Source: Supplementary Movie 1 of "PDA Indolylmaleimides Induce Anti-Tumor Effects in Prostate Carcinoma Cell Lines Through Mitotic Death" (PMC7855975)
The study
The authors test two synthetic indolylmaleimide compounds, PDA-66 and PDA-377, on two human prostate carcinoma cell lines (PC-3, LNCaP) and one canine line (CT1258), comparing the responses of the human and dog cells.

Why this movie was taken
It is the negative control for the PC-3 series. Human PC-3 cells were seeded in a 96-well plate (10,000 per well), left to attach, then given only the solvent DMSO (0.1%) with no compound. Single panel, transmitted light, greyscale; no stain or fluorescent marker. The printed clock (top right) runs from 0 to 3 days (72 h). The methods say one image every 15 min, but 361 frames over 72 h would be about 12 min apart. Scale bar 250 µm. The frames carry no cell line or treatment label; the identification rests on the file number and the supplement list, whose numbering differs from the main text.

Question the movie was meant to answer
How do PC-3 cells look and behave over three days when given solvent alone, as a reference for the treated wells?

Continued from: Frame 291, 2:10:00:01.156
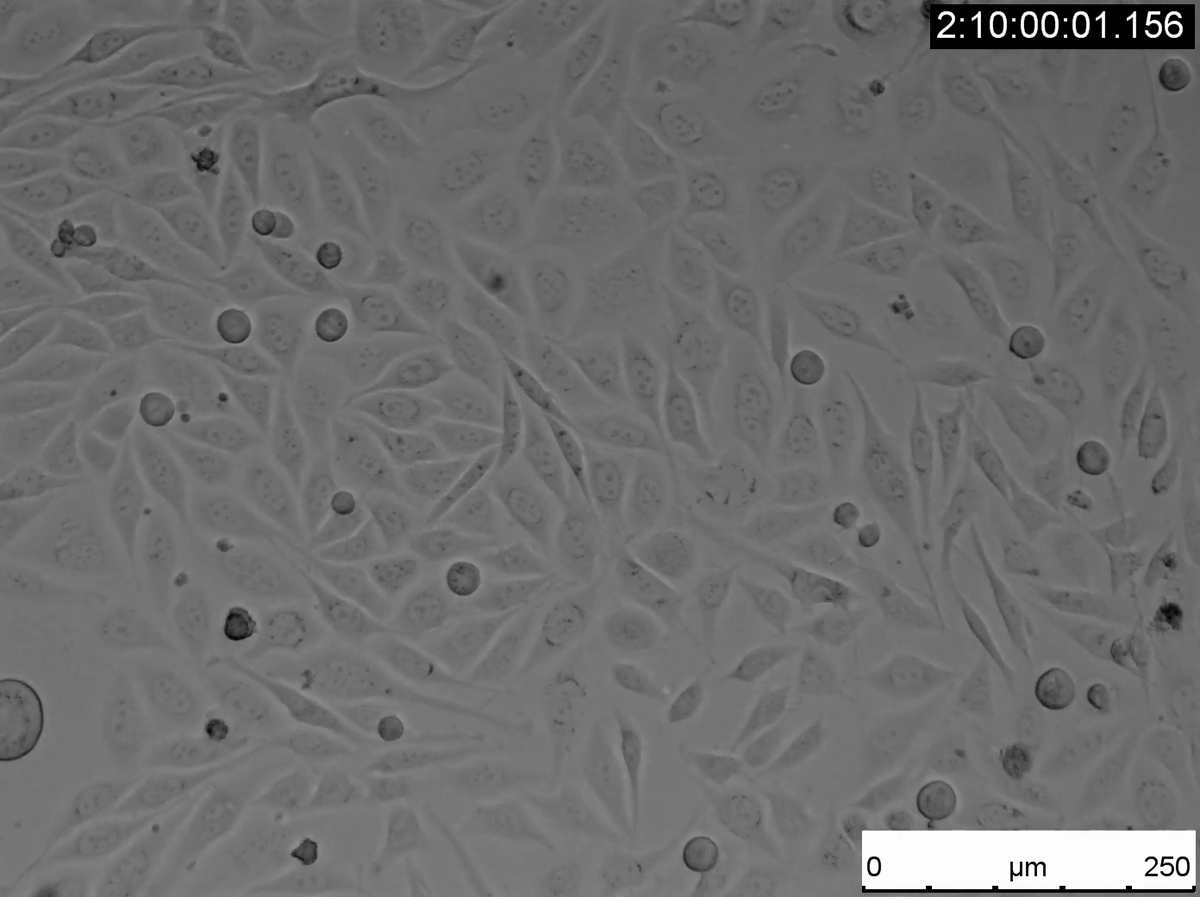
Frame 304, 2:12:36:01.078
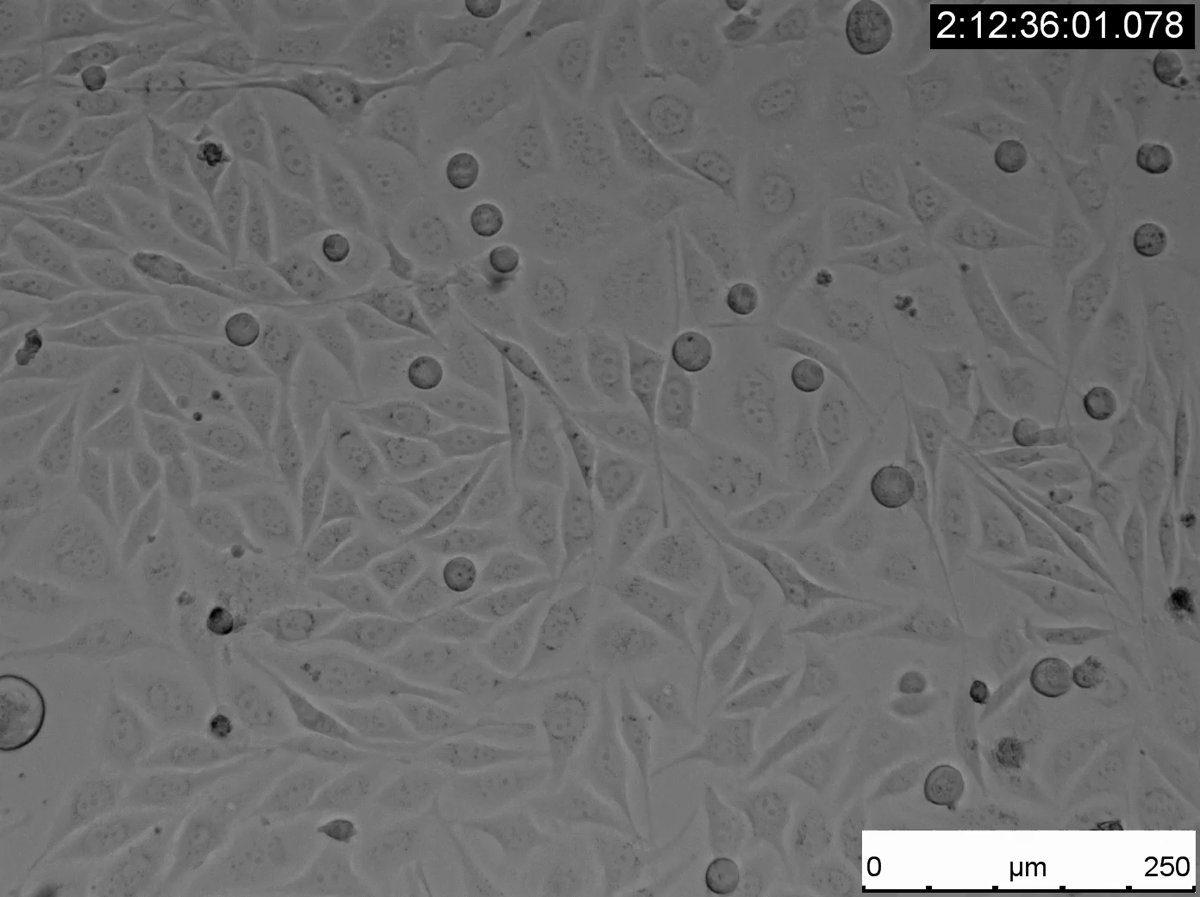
PC-3 cells under solvent still enter and complete mitosis in a nearly filled dish, so crowding has not stopped the cycle. One lower-right cell shows the sequence clearly: still flat at 58.8 h, it rounds with its nucleus visible at 59.2 h, is a sphere by 59.8 h, pinches at the waist at 60.2 h, is two lobes at 60.4 h and is flattening by 60.6 h. The actomyosin ring thus probably closes within about 24 minutes. Two left-centre round cells each become pairs and flatten, and the two small spheres at centre-right spread within 24 minutes. New round cells appear at upper centre and upper right.

Large cells also round: one at centre-right does so by 59.2 h, reaching about 34 µm across, perhaps polyploid, but shows no furrow yet. The last of the three slow upper-right cells, round since about 46.5 h, flattens near 59.6 h as one granular cell, again favouring slippage. The giant left-edge body, the bottom oval and several other spheres remain undivided, so arrest or poor attachment remains possible.

The dark lower-left ball shrinks further and a small sphere at lower right becomes knobbly, both favouring scattered death.

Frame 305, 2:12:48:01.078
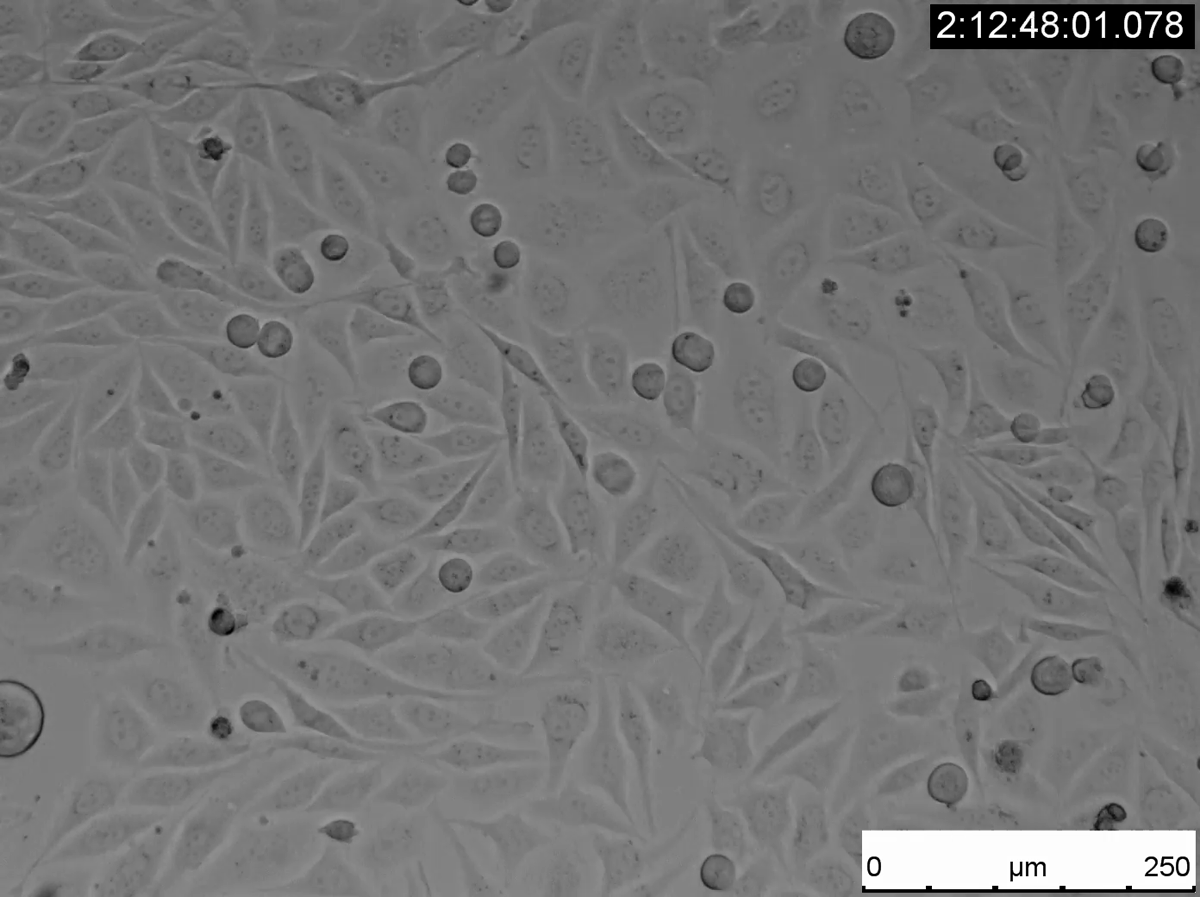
Mitotic entry bursts in this near-confluent PC-3 population: within 12 minutes, about five flat cells to the left and in the centre contract into smooth spheres or ovals. The clearest is a central cell that withdraws its long tail and becomes a sphere, as expected when adhesions release and cortical myosin tension rises, though none of these cells has divided yet. At left-centre, two touching spheres resemble sisters, but each matches the diameter of the earlier single sphere, and the second occupies a flat neighbour's place. It is therefore probably a newly rounded neighbour.

A round cell at upper centre-left does divide, giving two smaller, equal spheres, so entry and cytokinesis run side by side. Three spheres on the right become lobed with dark rims; tilted daughters overlapping in projection would explain this, but blebbing could too.

The large centre-right and giant left-edge cells still lack furrows. The knobbly lower-right sphere smooths partly, so its blebs retract, which weakens my reading of death.

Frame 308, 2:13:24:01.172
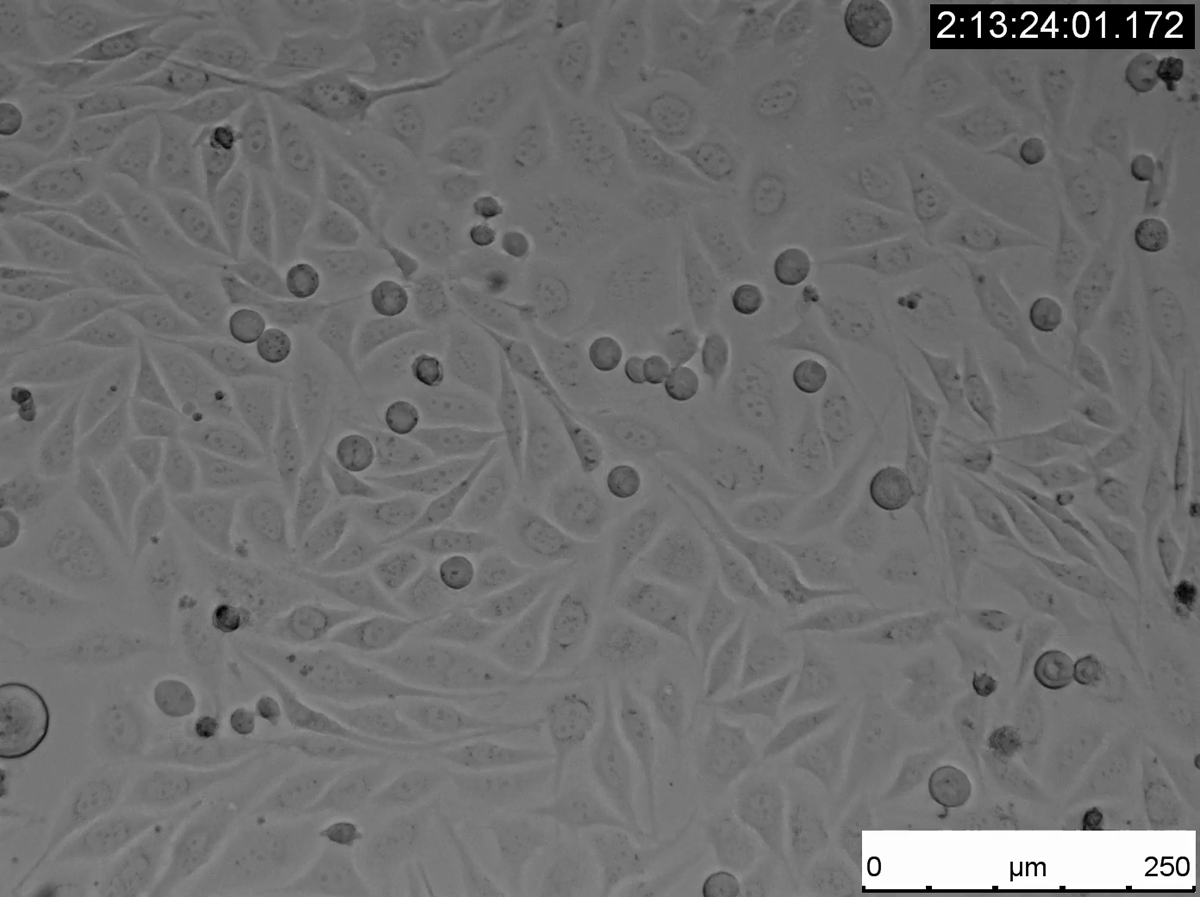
PC-3 cells carry the mitotic burst on into cytokinesis, while new cells still round up. The large central sphere splits into two equal daughters within 12 minutes, and both are flattening by 61.4 h. Its round neighbour then divides into two small spheres, while an adjacent flat cell that rounded at 61.0 h stays single. At lower left, the rounding oval also becomes two small spheres. This confirms mitosis in part of the group, though the central tail-withdrawing cell has only tightened into a sphere.

Two of the lobed spheres at right each resolve into a round cell beside a flatter one, and the third spreads. This favours tilted daughters re-adhering at different times over blebbing. The touching left-centre pair stays round, consistent with newly rounded neighbours rather than sisters.

The large centre-right and giant left-edge cells still show no furrow. The lower-right sphere turns knobbly again, restoring suspicion of death, and an upper-right sphere becomes a dark, ragged mass, probably dying too.

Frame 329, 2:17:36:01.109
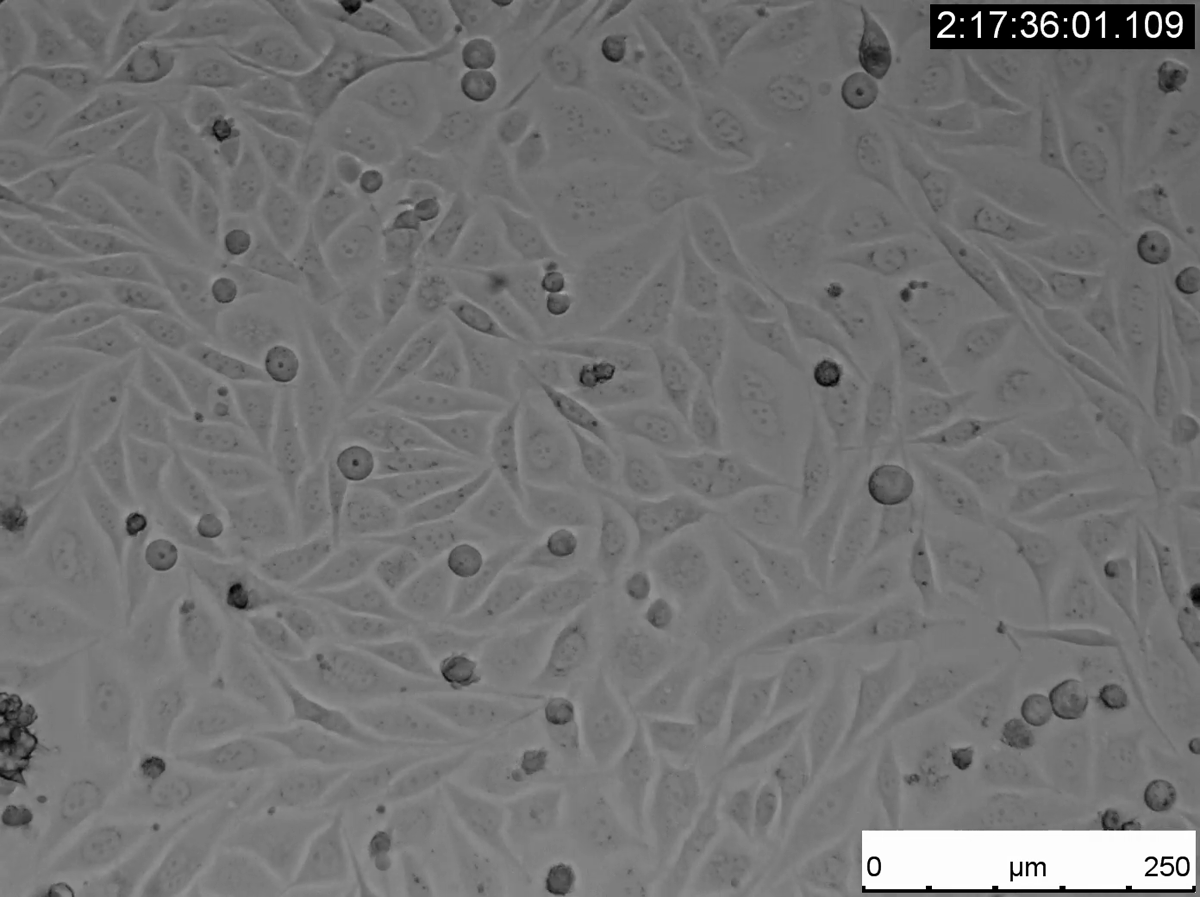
The giant left-edge PC-3 cell breaks down: smooth until at least 62.8 h, it is a dark cluster of coarse blebs by 63.6 h and remains so two hours later. No furrow was seen, so an abnormally large, perhaps polyploid cell probably dies after prolonged rounding. This weakens my suggestion that it was viable, although what seemed to be the same cell respread after blebbing on day one.

Ordinary mitosis continues beside it. One nearby cell is flat at 62.8 h, round at 63.6 h, two spheres at 64.2 h and two attached daughters by 65.6 h. A pale oval cell also divides and flattens within 1.4 hours.

The slow class persists. The large centre-right sphere and two at left-centre stay round throughout, while another long-lived sphere right of centre shrinks into a dark, rough ball after 64.8 h, favouring death during arrest. The large top-right sphere, however, turns rough and then becomes a tapered, apparently attached body, so slippage or tethered death are both possible.

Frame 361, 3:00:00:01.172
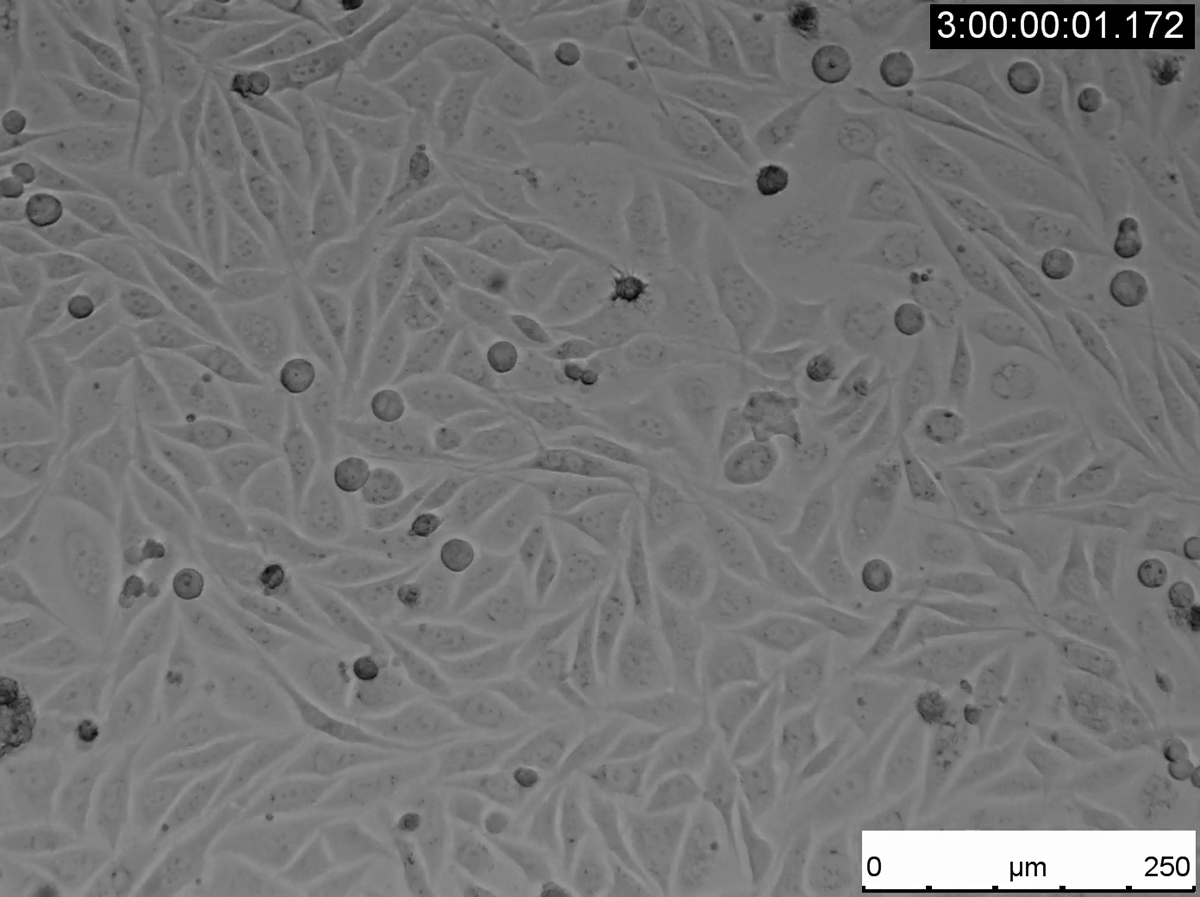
PC-3 cells under solvent are still dividing at 72 h, so crowding has slowed neither mitotic entry nor daughter re-adhesion enough to stop growth. At lower left, several paired spheres at 66.6 h are flat by 67.8 h. A large sphere touching a dying cell is single at 69.8 h, paired at 71 h and spread by 72 h, so the death beside it does not block mitosis.

The slow class reaches several endings. The large centre-right sphere, round for over ten hours, flattens after 69.8 h into apparently one granular cell, as does the large lower-right sphere, favouring slippage or failed cytokinesis. At least three left-centre spheres remain round throughout.

The giant left-edge cell smooths briefly near 67.8 h, then collapses into a granular mass, and the tapered top-right body becomes a dark clump; both favour death. Prolonged rounding and scattered death therefore belong to this proliferating baseline, and rounding alone cannot indicate a drug effect.

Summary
PC-3 cells under solvent crawl, divide and fill the dish. Actin pushes the leading edge forward, adhesions grip, and myosin retracts the rear; one cell covers about 200 µm between 10.6 and 19.4 h. At mitosis, adhesions release, the cell rounds, the spindle separates the chromosomes, an actomyosin ring splits the cell, and daughters re-adhere. These molecules are known from other work; the movie shows only shape.

At 0 h, roughly fifty loosely associated spindle cells lie on mostly free substrate. The first cell cleaves within 12 minutes and its daughters are spread by 4 h; its neighbour rounds, divides and respreads between 2.2 and 4.2 h, and one at 37–39 h takes about as long. Round cells and daughters rise to about 30 near 46 h, dip near 48 h, climb again with a cluster of divisions near 51 h, dip near 59 h and stay numerous from the burst at 60.8 h to the end. By 72 h an almost continuous layer of aligned cells still contains dividing ones. Some cells stay round for many hours, then flatten without visible daughters or die. Death stays scattered.

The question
PC-3 cells in solvent remain attached, motile and proliferative for three days, with mostly short divisions and scattered death. The movie answers this clearly for appearance and behaviour: the 0, 19.4, 41, 58 and 72 h frames show sparse spindles becoming a near-confluent layer, and 2–4 h and 37–39 h show complete divisions. Cell number rises from about 50 to roughly 400, if a central ninth of the field with about 45 cells is representative. That fits about three doublings, although cells may also crawl in. As a quantitative reference the movie is only partial: one unstained field cannot give reliable mitotic, arrest or apoptotic rates. Without an untreated well it cannot show that DMSO is harmless, and cell identity rests on the file listing.

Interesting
First, some cells round for ten to nineteen hours. Several then flatten apparently single (two below the centre at 56 h, the large centre-right cell after 69.8 h); one at right, round from about 31.5 h, fragments near 50.5 h. Drug-arrested cells are known to choose between slippage and death (PMC3006339), and the same choice may occur here without drug, with moderate confidence; detachment or imaging stress could contribute, and one early rounded cell still had its nucleus. Histone and tubulin reporters would test this, with untreated and less-illuminated wells.

Second, a giant left-edge cell blebs and apparently respreads on day one, rounds again near 57 h and collapses by 72 h. This could mean that a polyploid cell survives one failed mitosis but not the next. A granular sheet stays in that place between the two episodes, so it is probably one cell, but its ploidy is unknown and confidence is low; lineage tracking with DNA-content and caspase reporters would help.

Third, mitoses cluster in time near 46, 51 and 61 h, sometimes among neighbours. Shared plating history, sister-cell timing or chance could explain this. The clustering is fairly clear, its cause is not. Tracking every division with FUCCI, and comparing it with randomised timings across wells, would separate these.

